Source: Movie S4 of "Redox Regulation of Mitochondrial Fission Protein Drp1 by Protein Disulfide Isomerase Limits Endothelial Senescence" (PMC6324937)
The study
The authors lower PDIA1 with siRNA in cultured human umbilical vein endothelial cells (HUVECs) and test what this does to mitochondrial shape, fission, fusion and function, and to the cells themselves.

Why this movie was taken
It is the PDIA1 siRNA condition of a live mitochondrial fusion assay; Movie S3 is the control siRNA counterpart. The frames carry no label, so the condition is taken from the text and file order. Cells express photoactivatable GFP targeted to mitochondria (mito-PA-GFP, green, visible only after activation) and are stained with Mito-Tracker Red (red, mitochondria). A small region (about 400 µm²) is photoactivated with a 405 nm laser; imaging runs before and after activation. Single merged red and green view, confocal microscope, 63× objective with 2× zoom. Frame interval, total duration and scale bar are not given.

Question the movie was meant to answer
After photoactivation, how do the position and brightness of the green signal behave over time within the mitochondria of a PDIA1-depleted cell?

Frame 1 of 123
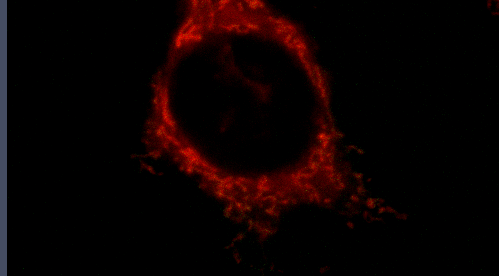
This endothelial cell keeps its mitochondria in a balance of fusion and fission. In cells generally, mitofusins join outer membranes and OPA1 joins inner membranes, so matrix contents mix, while Drp1 cuts the tubules. PDIA1, a mainly ER-resident enzyme that exchanges and reduces protein thiols, has been lowered here by siRNA, and that loss might tip the balance through redox changes on these proteins.

The assay tests matrix continuity. PA-GFP switched on in a small patch can spread within seconds along an already continuous tubule, but it enters a separate mitochondrion only by fusion, which dilutes it. If the mitochondria are isolated, the signal should stay local and bright, apart from organelle movement and bleaching.

The cell appears to be in its resting state before activation: MitoTracker marks the mitochondria throughout, with only a trace of PA-GFP signal among them. Mitochondria crowd tightly around the large, mostly unstained nucleus, too densely to tell tubules from packed fragments. Where the cytoplasm thins toward the periphery, they resolve into short rods and dots with gaps between them, which suggests a fragmented population. One optical section cannot exclude connections above or below, and this frame alone cannot attribute the shape to PDIA1 loss.

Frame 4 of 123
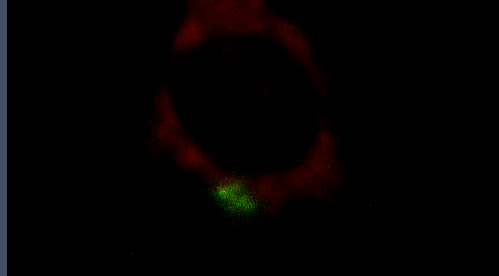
A group of mitochondria just beside the nucleus, on the side facing the thinning cytoplasm, now carries activated PA-GFP, so the fusion test has begun. While the cell was still in focus, the signal filled about half a dozen short, bright bodies lined up like beads, with little reaching the MitoTracker-stained mitochondria around them. A well-connected tubule would be expected to carry freely diffusing matrix GFP out of the patch quickly, so this confinement fits separate matrix compartments, though it is too early to judge fusion.

The haze now replacing the beads is not matrix mixing: MitoTracker blurs and dims throughout the cell at the same moment, so focus has been lost, and the PA-GFP drop cannot be read as dilution.

My earlier impression of fragmentation needs tempering: a long, branched mitochondrion crossed the nuclear area, probably above, below or in a nuclear fold, so some tubules persist.

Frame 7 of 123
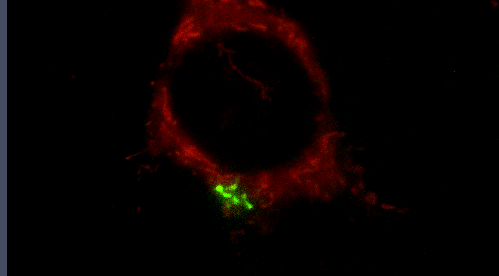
The activated mitochondria have kept their PA-GFP: with focus restored, the label is again concentrated in the same few short, bright bodies beside the nucleus. MitoTracker sharpens throughout the cell at the same moment, confirming that the intervening dimming was optical rather than matrix mixing or loss of the protein.

The neighbouring perinuclear mitochondria remain essentially free of PA-GFP even though they lie almost against the labelled ones. This shows that crowding alone does not exchange matrix; both membranes would have to fuse. No transfer is evident so far, but fusion events are intermittent and the elapsed time is unknown, so this is not yet evidence of a fusion defect. Some labelled bodies touch in a short, kinked chain, and could be abutting fragments or one constricted tubule.

The branched mitochondrion over the nuclear area persists largely unchanged, and short rods still dominate the thin periphery, alongside a few slender threads. The population is therefore mixed, not uniformly fragmented.

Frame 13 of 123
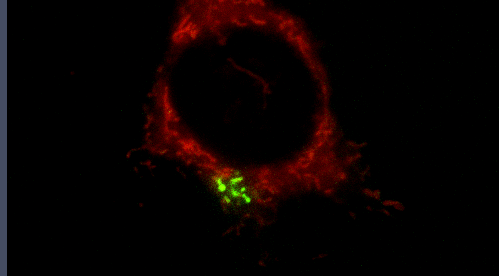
The activated mitochondria are moving and rearranging without visibly sharing their PA-GFP beyond the group. The kinked chain first opens into discrete bodies, and its brightest member swings from lying along the chain to standing upright beside it. Several bodies then draw close again. The easy separation favours abutting fragments over one constricted tubule, although fission or tilting out of the optical section could look the same.

The bodies stay bright and the unlabelled neighbours gain no clear PA-GFP, so there is little sign of matrix dilution. One body nearer the nucleus becomes brighter, but a shift into focus explains that as well as transfer from a labelled partner. Exchange between two labelled mitochondria would be hard to detect here.

The long mitochondrion over the nuclear area extends a thin tail from one end while its opposite, branched end becomes less visible. Mitochondria are therefore still mobile, probably along the cytoskeleton, so immobility alone does not explain the confinement.

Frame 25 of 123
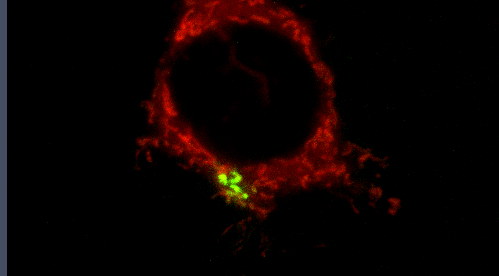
The activated mitochondria keep regrouping, but their matrix PA-GFP still stays beside the nucleus. Two beads at the group's outer end stand apart from the rest for a while, then lie close to it again, and the group ends as fewer, thicker-looking bodies. Fusion among labelled partners could produce this, but so could tight packing, because labelled matrices mix invisibly.

Around the group's outer edge, MitoTracker-stained mitochondria now show weak PA-GFP more clearly. At least one dimmer labelled body has lain at that edge since activation, so part of this is probably weak initial activation rather than transfer, and the bright bodies do not clearly dim in return. MitoTracker detail also strengthens through much of the cell while the long mitochondrion over the nucleus blurs, so the focal plane has probably shifted and revealed more of these organelles. Limited sharing remains possible, but not wide spread.

In the thin periphery, the outermost rods become more rounded or curled. That may reflect reshaping, bending or a different optical section, and does not by itself show fission.

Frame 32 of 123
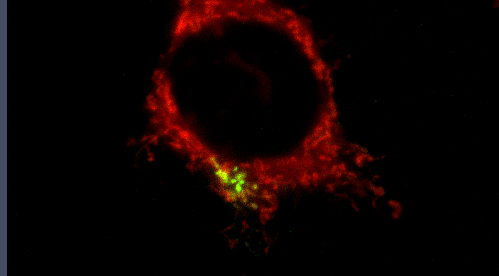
The activated mitochondria now give the best sign so far that matrix PA-GFP can pass to a partner, though only locally. The bright body nearest the nucleus loses its intense PA-GFP dominance, while a short MitoTracker-stained mitochondrion running from it along the nuclear edge gains label early in the interval and keeps it. One body dimming as its neighbour brightens is what dilution by fusion would produce. A labelled tubule tilting into the optical section could look similar, especially as the long mitochondrion over the nucleus keeps blurring.

The rest of the group resolves into smaller, dimmer dots, with weak label persisting around them. MitoTracker stays strong nearby, so a general loss of focus is not the whole explanation; bleaching, movement out of plane, fission or further sharing may contribute.

Most perinuclear mitochondria still lack clear PA-GFP. A faint trace in distant peripheral rods is too weak, and too far from the group, to count as transfer. Fusion therefore seems limited rather than absent.

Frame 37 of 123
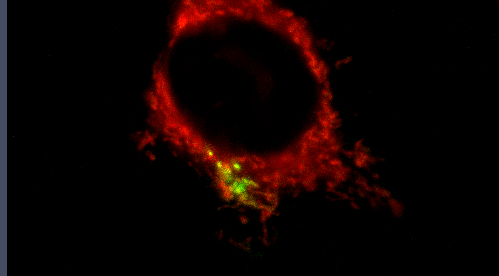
The slender labelled mitochondrion along the nuclear edge, the best candidate for matrix transfer, now appears to divide. It begins as a thread joined to the group; its far end then brightens and thickens into a short rod, and finally becomes a bead set apart by a gap, with a second bead left at the group's edge. Constriction and fission, typically Drp1-driven, would produce this sequence, carrying PA-GFP outward inside a fragment without any fusion. A thin bridge leaving the optical section could mimic it.

On the group's outer side, MitoTracker-stained threads come into view as a small looping network carrying weak PA-GFP. This could be matrix shared through fusion, but focus shifts early in the interval: the discrete beads merge into a haze and the mitochondrion over the nucleus blurs further. That haze is therefore not good evidence of mixing, and one compact bright bead reappears within it at the end. Most perinuclear mitochondria still lack clear label.

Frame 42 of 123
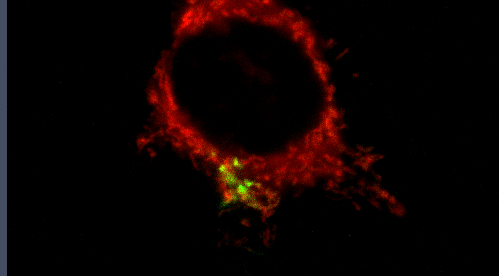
The activated mitochondria still hold most of their PA-GFP as separate matrix compartments. The labelled group first softens into a haze, then resolves again into several compact, bright bodies beside the nucleus, as the faint mitochondrion over the nucleus also regains some definition. Mixed matrix would not sort itself back into the same kind of beads, so the haze was mainly defocus.

The bead that had separated along the nuclear edge behaves differently: it elongates slightly, then fades while the main group sharpens. Fusion with an unlabelled mitochondrion could dilute it this way, but no neighbour clearly gains label, so its own drift out of the optical section is at least as likely.

On the group's outer side, the looping MitoTracker-stained threads keep their weak PA-GFP without brightening further. That fits limited earlier sharing or weak initial activation, not continuing spread. Mitochondria elsewhere around the nucleus remain without clear label, although a peripheral rod straightens, so organelle movement continues.

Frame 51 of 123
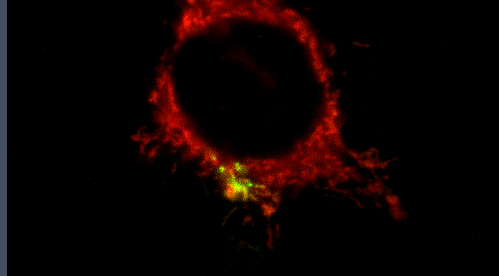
The activated mitochondria draw into a tighter cluster, where matrix sharing is possible but still local. The brightest central bead first extends toward a smaller labelled neighbour, giving a short, irregular, branched body, and then its outline softens as PA-GFP overlaps more evenly with MitoTracker. Beside it, a MitoTracker-rich mitochondrion that had little label gains some and keeps it. Fusion could produce this, but stacking within the optical section could too, since MitoTracker also strengthens in the cluster.

The two beads nearest the nucleus stay distinct, and most perinuclear mitochondria remain without clear PA-GFP. The looping threads on the outer side bunch up and their weak label does not spread, which argues against continuing transfer there.

Toward the periphery, mitochondria on both sides now resolve as slender, looped or branched threads where short pieces appeared before. A focal shift into the thin cytoplasm probably contributes, so my earlier impression of fragmentation there was partly an effect of the optical section.

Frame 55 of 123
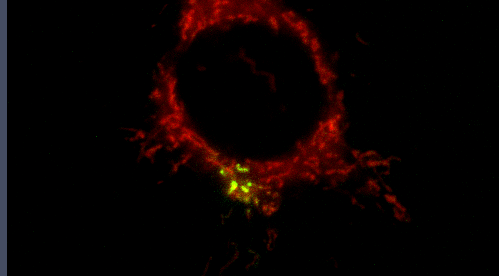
The activated mitochondria still hold their PA-GFP in discrete, concentrated matrix compartments. The softened cluster first sharpens into an intense, bent bar, which in the last step gives way to separate bright bodies with a gap between them. Fission of a labelled tubule could do this, but so could abutting mitochondria moving apart. Either way, no unlabelled partner is needed.

The long mitochondrion over the nucleus sharpens into a kinked thread at the same time, so focus explains much of the regained contrast. This weakens my previous suggestion of matrix sharing in the cluster: the overlap was probably largely stacking and blur, and the MitoTracker-rich neighbour no longer stands out there.

Near the nucleus, one labelled mitochondrion resolves as a short, bent rod, while the farther patch along the nuclear edge fades without an obvious recipient. Weak label persists around the group, but most perinuclear mitochondria remain without clear PA-GFP. Peripheral mitochondria still include slender threads alongside short rods, confirming a mixed population.

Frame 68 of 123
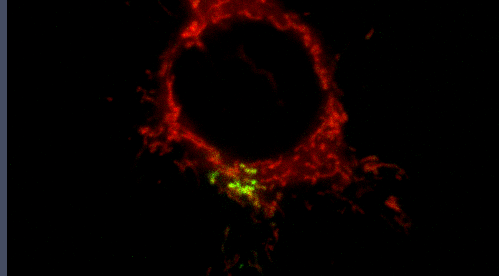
The activated mitochondria keep moving as separate compartments without handing their PA-GFP to most neighbours. One labelled body moves out from the group along the nuclear edge as a short rod. A second, smaller bead appears beside it in one step, wanders into the thin cytoplasm, then returns until the two touch and look like one thicker body. The bead may have split from the rod or come from the group. Their meeting could be fusion between labelled partners, but contact alone would look the same.

Another small PA-GFP bead, with very little MitoTracker, appears just beyond the group and travels steadily outward by about a quarter of the nuclear width. Transport rather than matrix mixing therefore widens the labelled area. The bent rod nearest the nucleus keeps its shape for most of the interval.

The brightest central bodies break up into smaller, dimmer pieces that then line up again. Fission, separation of abutting fragments, sharing or bleaching could contribute, but no neighbour clearly gains what they lose.

Elsewhere, a mitochondrial ring on the nuclear flank loses its opening, and tubules fill a gap in the perinuclear rim, so unlabelled mitochondria remain mobile. Weak PA-GFP in an isolated mitochondrion across the cell probably reflects background activation, making faint label poor evidence of fusion.

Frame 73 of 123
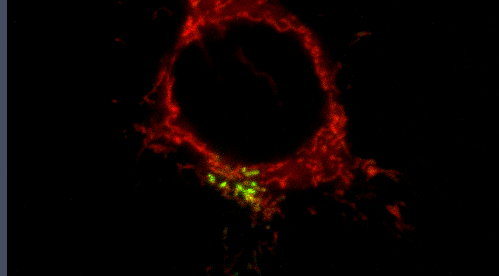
The activated mitochondria break into more widely spaced units, each keeping its own matrix PA-GFP. A body at the flank of the central cluster, on the side of the departing pair, separates partway through the interval and remains as a bright bead between the two. Fission could release it, but so could the parting of abutting fragments. Either way, the labelled area extends without any need for fusion.

The departing pair, now looking like one body, rounds up, curls and stretches again, but stays distinct from the group. It carries at least as much MitoTracker as mitochondria in the thin periphery, so nothing here points to depolarization. The bent rod nearest the nucleus hardly changes. The central bodies end more granular and slightly dimmer, with weak label still around them, but no neighbour clearly gains PA-GFP, so limited sharing remains unproven.

Unlabelled mitochondria are still dynamic: a slender tubule becomes evident along the nuclear flank, and the isolated mitochondrion across the cell unfolds from a short rod into a bent thread, though a focal change may contribute. Confinement therefore coexists with movement and reshaping.

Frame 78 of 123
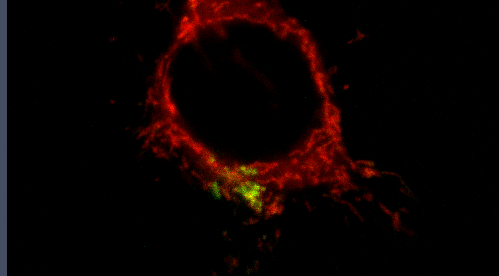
The activated mitochondria regroup, but their PA-GFP stays beside the nucleus and no wider matrix exchange appears. The departing body opens into two linked beads by mid-interval, with a partial gap between them before it dims and blurs. This suggests that the two labelled mitochondria that met there may still be separate organelles lying end to end. MitoTracker in it fades too, but only to about the level of peripheral mitochondria, so low membrane potential is not indicated. The bead between it and the central cluster shrinks and disappears late, without an obvious recipient. It may have fused, rejoined the cluster or left the optical section.

The central bodies first sharpen into a compact, bright shape, then broaden into a granular clump, while more PA-GFP overlaps MitoTracker between the clump and the nuclear edge. Fusion could produce that overlap, but the mitochondrion over the nucleus fades simultaneously and slender peripheral tubules become clearer, so a focal shift is at least as likely. The short rod nearest the nucleus stays in place and separate, though it softens. Dense neighbouring perinuclear mitochondria still lack clear label, so any sharing remains local.

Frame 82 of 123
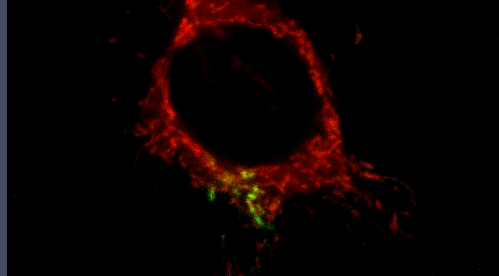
The central labelled mitochondria unpack from the granular clump and stretch away from the nucleus, carrying their PA-GFP into thinner cytoplasm. The clump first narrows into a column, then a bright bead stands out at its outer end, and finally that end resolves as a slender, beaded thread with a faint tip. Pulling along microtubules, probably by kinesin, would produce this, although fusion of labelled beads end to end could also build the thread. Little MitoTracker overlaps its tip, which fits rapid movement between channel scans as well as low membrane potential.

The departing body shifts back toward the perinuclear mass, rounds up, then moves out again as a short, bright rod. Contact with neighbours therefore left no obvious dilution.

The body nearest the nucleus sharpens, so blur exaggerated its earlier softening. The weak PA-GFP overlapping MitoTracker beside it persists, however, leaving limited local sharing possible. Adjacent unlabelled mitochondria still gain no clear label.

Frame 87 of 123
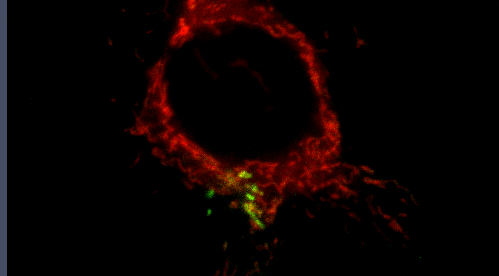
The departing mitochondrion now separates into two. It holds as a short, slightly bent rod almost to the end, sometimes narrowed at its middle, then resolves in the last step into two PA-GFP beads with a clear gap. Drp1-driven scission fits this abrupt split. However, two labelled mitochondria met at this place earlier and later showed as linked beads, so the parting of partners that never fused would look the same, and a thin bridge below detection cannot be excluded. Neither case needs fusion with an unlabelled mitochondrion.

The rod carries somewhat less MitoTracker than peripheral mitochondria even while nearly stationary, and its pieces carry less still, so motion between channel scans seems a weak explanation. Dye bleaching by the 405 nm pulse is also unlikely to be the main cause, because the activated bodies kept their MitoTracker through activation. Low membrane potential, which would disfavour inner-membrane fusion, remains possible, as does a focal offset between channels in this thin cytoplasm.

The outward thread first sharpens into a slender, continuous tubule, then loses its faint tip and ends shorter and more beaded, probably retracting or leaving the plane. A weak PA-GFP patch along the nuclear edge fades without an obvious recipient. The body nearest the nucleus changes shape but stays bright, and its dense unlabelled neighbours gain no clear label.

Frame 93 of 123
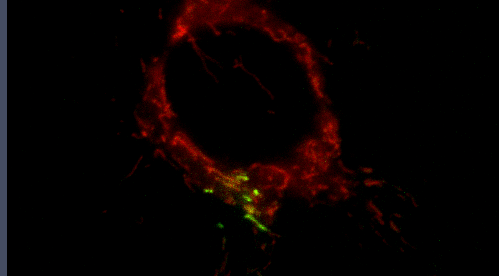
The two labelled mitochondria that came apart now behave as independent organelles. That confirms they are separate, though it cannot say whether fission or simple parting released them. The outer bead drifts steadily away into the thin cytoplasm with concentrated PA-GFP and almost no MitoTracker. Its partner stays near the cluster, turns into a short rod and regains MitoTracker to above the level of peripheral mitochondria. A lasting loss of membrane potential is therefore unlikely for the partner; position relative to the focal plane or overlap with stained neighbours explains its change better. Neither visibly shares its matrix.

In the central group, the outward-reaching mitochondrion straightens late into a slender rod, and the bodies behind it stand apart. Cytoskeletal pulling probably contributes, but the threads over the nucleus also sharpen, one of them branched, so a focal shift accounts for some of the added definition.

An unlabelled tubule curving beside the innermost bright body becomes clearer without gaining evident PA-GFP: close contact still does not lead to detectable mixing. Weak label does persist in MitoTracker-stained mitochondria at the nuclear edge, so my description of that patch as fading was too strong; limited earlier sharing remains possible.

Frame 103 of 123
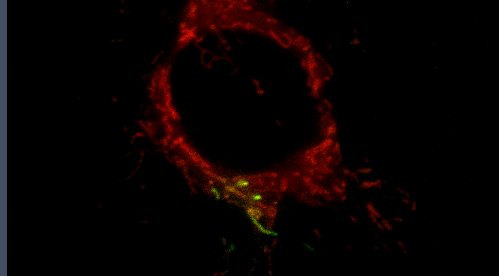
The outward-reaching mitochondrion spreads its matrix PA-GFP by stretching and then apparently dividing, not by visible fusion. It quickly grows a thin, faint tip into the peripheral cytoplasm, probably pulled along microtubules. The far end then separates and moves on as a dim fragment, leaving a shorter, curved thread. In other cultured cells, kinesin pulling draws out such tails, which Drp1 then helps sever (PMC10998583). That process fits here, though a bridge too thin to detect could remain.

The outer bead travels farther, then dims and spreads near MitoTracker-stained mitochondria. None clearly gains label, so unfolding or leaving focus is as likely as dilution. Its former partner curls against the perinuclear mass, and the two bright bodies nearest the nucleus stay distinct.

Over the nucleus, the long mitochondrion turns beaded and loses continuity with its branched end midway, and the remaining piece shortens to about half its length and thickens into a bent, knobbed body. It is still in focus as it does so, which supports fission and contraction. The threads near that lost end rearrange into a small looped network. Overlap could mimic joining, but fusion there is possible, so confined PA-GFP cannot be read as a cell-wide absence of fusion.

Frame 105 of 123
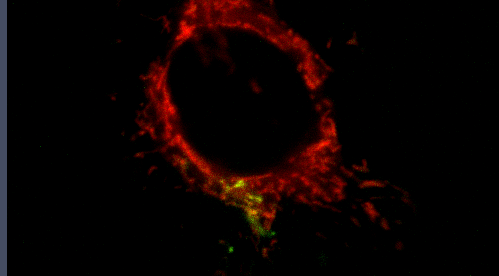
The outer mitochondrion still keeps its matrix PA-GFP: the dim, spread signal in the thin cytoplasm contracts into a compact bright bead. Diluted matrix would not reconcentrate, so its earlier dimming was unfolding or defocus, not fusion.

Its former partner straightens into a short rod against the perinuclear mass, then is lost from that spot in the last step. A labelled link appears at once just inward of it, reaching toward the innermost bright body, so it has most likely slid in to the group's edge. Contact or fusion between two labelled mitochondria would look alike there. A separate weak PA-GFP patch also overlaps MitoTracker farther along the nuclear rim, too far for the partner to have reached in one step at its usual pace. It is probably a weakly labelled mitochondrion coming into focus.

The focal plane does shift in that last step: the mitochondria over the nucleus blur while the rim sharpens and brightens. The outward thread's softening into a wedge, and the far fragment's fading, are therefore poor evidence of mixing. The looped network over the nucleus opens on one side before that blur, so my suggestion of fusion there weakens; overlap or a transient contact is as likely. Most perinuclear neighbours still lack clear label.

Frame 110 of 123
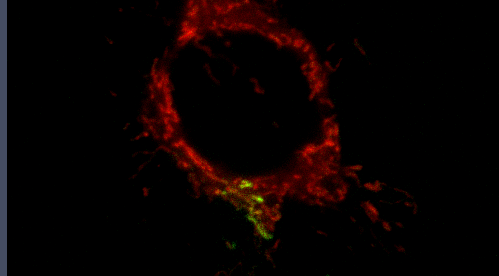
The activated mitochondria still hold most of their matrix PA-GFP as separate compartments beside the nucleus. The two bright bodies nearest the nucleus stay distinct throughout. A small labelled body remains at the group's edge where the former partner slid in, joined midway to the innermost bright body by a faint labelled bridge that then fades; contact or brief fusion between labelled mitochondria could explain it. The outward thread blurs midway, then returns as a slender, bright tubule, so its wedge shape was defocus, not mixing. MitoTracker now overlaps its outer part more clearly, which weakens low membrane potential as an explanation for this organelle, although fusion with or overlap by a stained neighbour could contribute.

The outer bead stays compact until the last step, then turns into dim spots beside weakly stained mitochondria. Fusion could dilute it this way, but it has dimmed and reconcentrated before. The weak patch along the nuclear rim fades without spreading.

Over the nucleus, the focus sharpens late: the possible network resolves into separate threads, further weakening fusion there. The isolated remnant is still the short, kinked, knobbed rod it was when last in focus, so its shortening was a real change of shape and not an effect of blur.

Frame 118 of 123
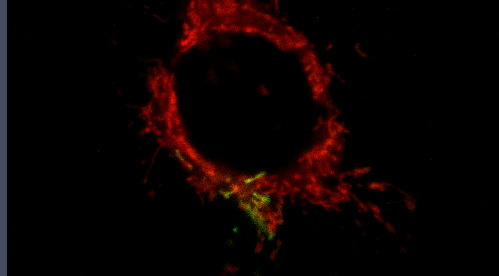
The mitochondrion nearest the nucleus changes shape without visibly losing its matrix PA-GFP: it stays compact, looks briefly ring-like midway, then lies as a slender rod along the nuclear edge by the end. Uncurling of a short tubule fits, though a labelled neighbour sliding into its place could look the same.

Farther along the nuclear rim, a curved tubule carrying both PA-GFP and MitoTracker gradually emerges, so my note that this patch faded without spreading was premature. Earlier fusion between a labelled and a resident mitochondrion could have made it, but no labelled body was seen travelling there, and weak initial labelling or unseen transport would also do. The threads over the nucleus blur steadily while peripheral tubules sharpen, so a focal shift probably reveals it too.

The outer bead becomes compact again with little MitoTracker, which argues against its dim spots having been fusion. The outward thread turns grainy and dimmer, and more PA-GFP overlaps MitoTracker in the central group; defocus and stacking leave limited sharing unresolved. Most perinuclear mitochondria still lack clear label.

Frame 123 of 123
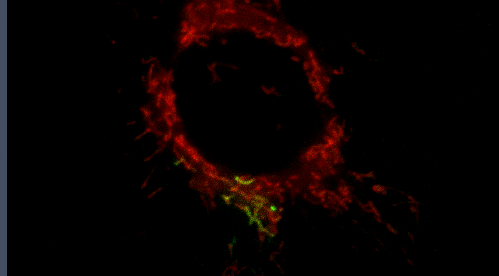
The movie ends with most activated PA-GFP still beside the nucleus, in mitochondria that have moved and reshaped without sharing matrix widely. The group blurs with the threads over the nucleus, then both sharpen. It resolves into slender, branched-looking threads and one compact bright bead, so its grainy dimming was mainly defocus. PA-GFP is now low relative to MitoTracker in many of these threads, whereas it dominated the early beads, which also carried MitoTracker. Local fusion within the cluster could have diluted it, though stacking and bleaching remain possible.

The innermost rod bends into a shallow curve and stays bright. Along the rim, the label shortens into a small, outward-pointing piece with less MitoTracker overlap, which weakens fusion with a resident as the explanation there. The outer bead stays compact, then dims late, as it has reversibly before.

Dense perinuclear neighbours still lack clear label. In the control siRNA movie, the mitochondria are long tubules and the same assay carries PA-GFP progressively through tubules well beyond the patch. This cell therefore shows restricted matrix exchange with limited local sharing possible, in the direction expected if PDIA1 loss impairs connectivity, but one cell of each kind cannot establish that.

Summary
Endothelial mitochondria share matrix proteins only when both membranes fuse, through mitofusins and OPA1; Drp1 divides them and cytoskeletal motors move them. PA-GFP therefore reports which mitochondria share a matrix. No frame interval is given, so times are frame numbers.

Before activation (frame 1), mitochondria crowd around the nucleus, with short rods toward the periphery. By frame 4, PA-GFP marks a few bead-like mitochondria beside the nucleus. Through frame 32 they regroup, and one possible local transfer appears along the nuclear edge. From about frame 55, labelled bodies separate: one small bead travels outward (frames 56–75), while two others meet (frames 65–68), stay together and part again at frame 87, the outer one drifting into thin cytoplasm. That parting may be fission or the release of partners that never fused. An outward thread stretches and probably sheds its tip by frame 103. By frame 123, much of the labelled group consists of slender threads carrying both PA-GFP and MitoTracker, alongside a compact bright bead. Dense perinuclear neighbours still lack clear PA-GFP. Repeated focal shifts caused several reversible dimmings.

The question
PA-GFP stays mostly beside the nucleus, in or near the activated group, and reaches farther mainly as labelled mitochondria move or stretch. Between about a third and just under half a nuclear width from the patch, the PA-GFP to MitoTracker ratio rises only from 0.03 to 0.12, and farther out it hardly changes. Within the patch it falls from about 1.4 to 0.5. Comparing frames 9 and 123, which have similar overall MitoTracker signal, the brightest area shrinks about eightfold, whereas total PA-GFP near the group falls by only about a fifth from frame 7 to 123, or somewhat more because early beads saturate. The label has therefore become less concentrated within the group; local fusion, unfolding and bleaching could all contribute.

In the control siRNA movie, a similar patch lies in long tubules, and over the same distances the ratio rises from 0.08 to 0.38, and from 0.08 to 0.23 farther out. The control spread continues long after activation, so it is not only diffusion along tubules already continuous. Matrix exchange is thus more restricted in this PDIA1-depleted cell than in this control cell, but one cell each, focal shifts and different network shapes prevent a general or causal conclusion.

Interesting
1. Activated mitochondria look like beads at frame 3, yet MitoTracker shows a similar spotted strand there before activation, and the pieces separate clearly only by frames 9–13. The pulse therefore did not create the beads at once, but light damage may have helped the strand break; in fibroblasts, excitation of red mitochondrial dyes makes mitochondria beaded (PMC11853634). The control tubule stayed tubular, so confidence is low. Test by varying laser dose, irradiating cells without PA-GFP, and imaging z-stacks.

2. Some labelled bodies carry little MitoTracker, notably the outer bead (frames 87–104) and the bead that travels outward (frames 58–75). Activation itself did not lower MitoTracker, and the outer bead's partner regained it, so bleaching by the pulse and lasting depolarization of the whole group are unlikely. Low membrane potential in these beads, or a focal offset between channels in thin cytoplasm, remains possible. Test with separate channels, TMRM, and a potential-independent mitochondrial marker.

3. Mitochondrial threads persist across the nuclear area, and one turns beaded, loses its branched end and shortens to about half between frames 98 and 102 while in focus. Fission followed by contraction is likely, with moderate confidence. The threads could lie in a nuclear groove or above or below the nucleus. Test with z-stacks and a nuclear-envelope marker, adding Drp1 imaging to check for scission.

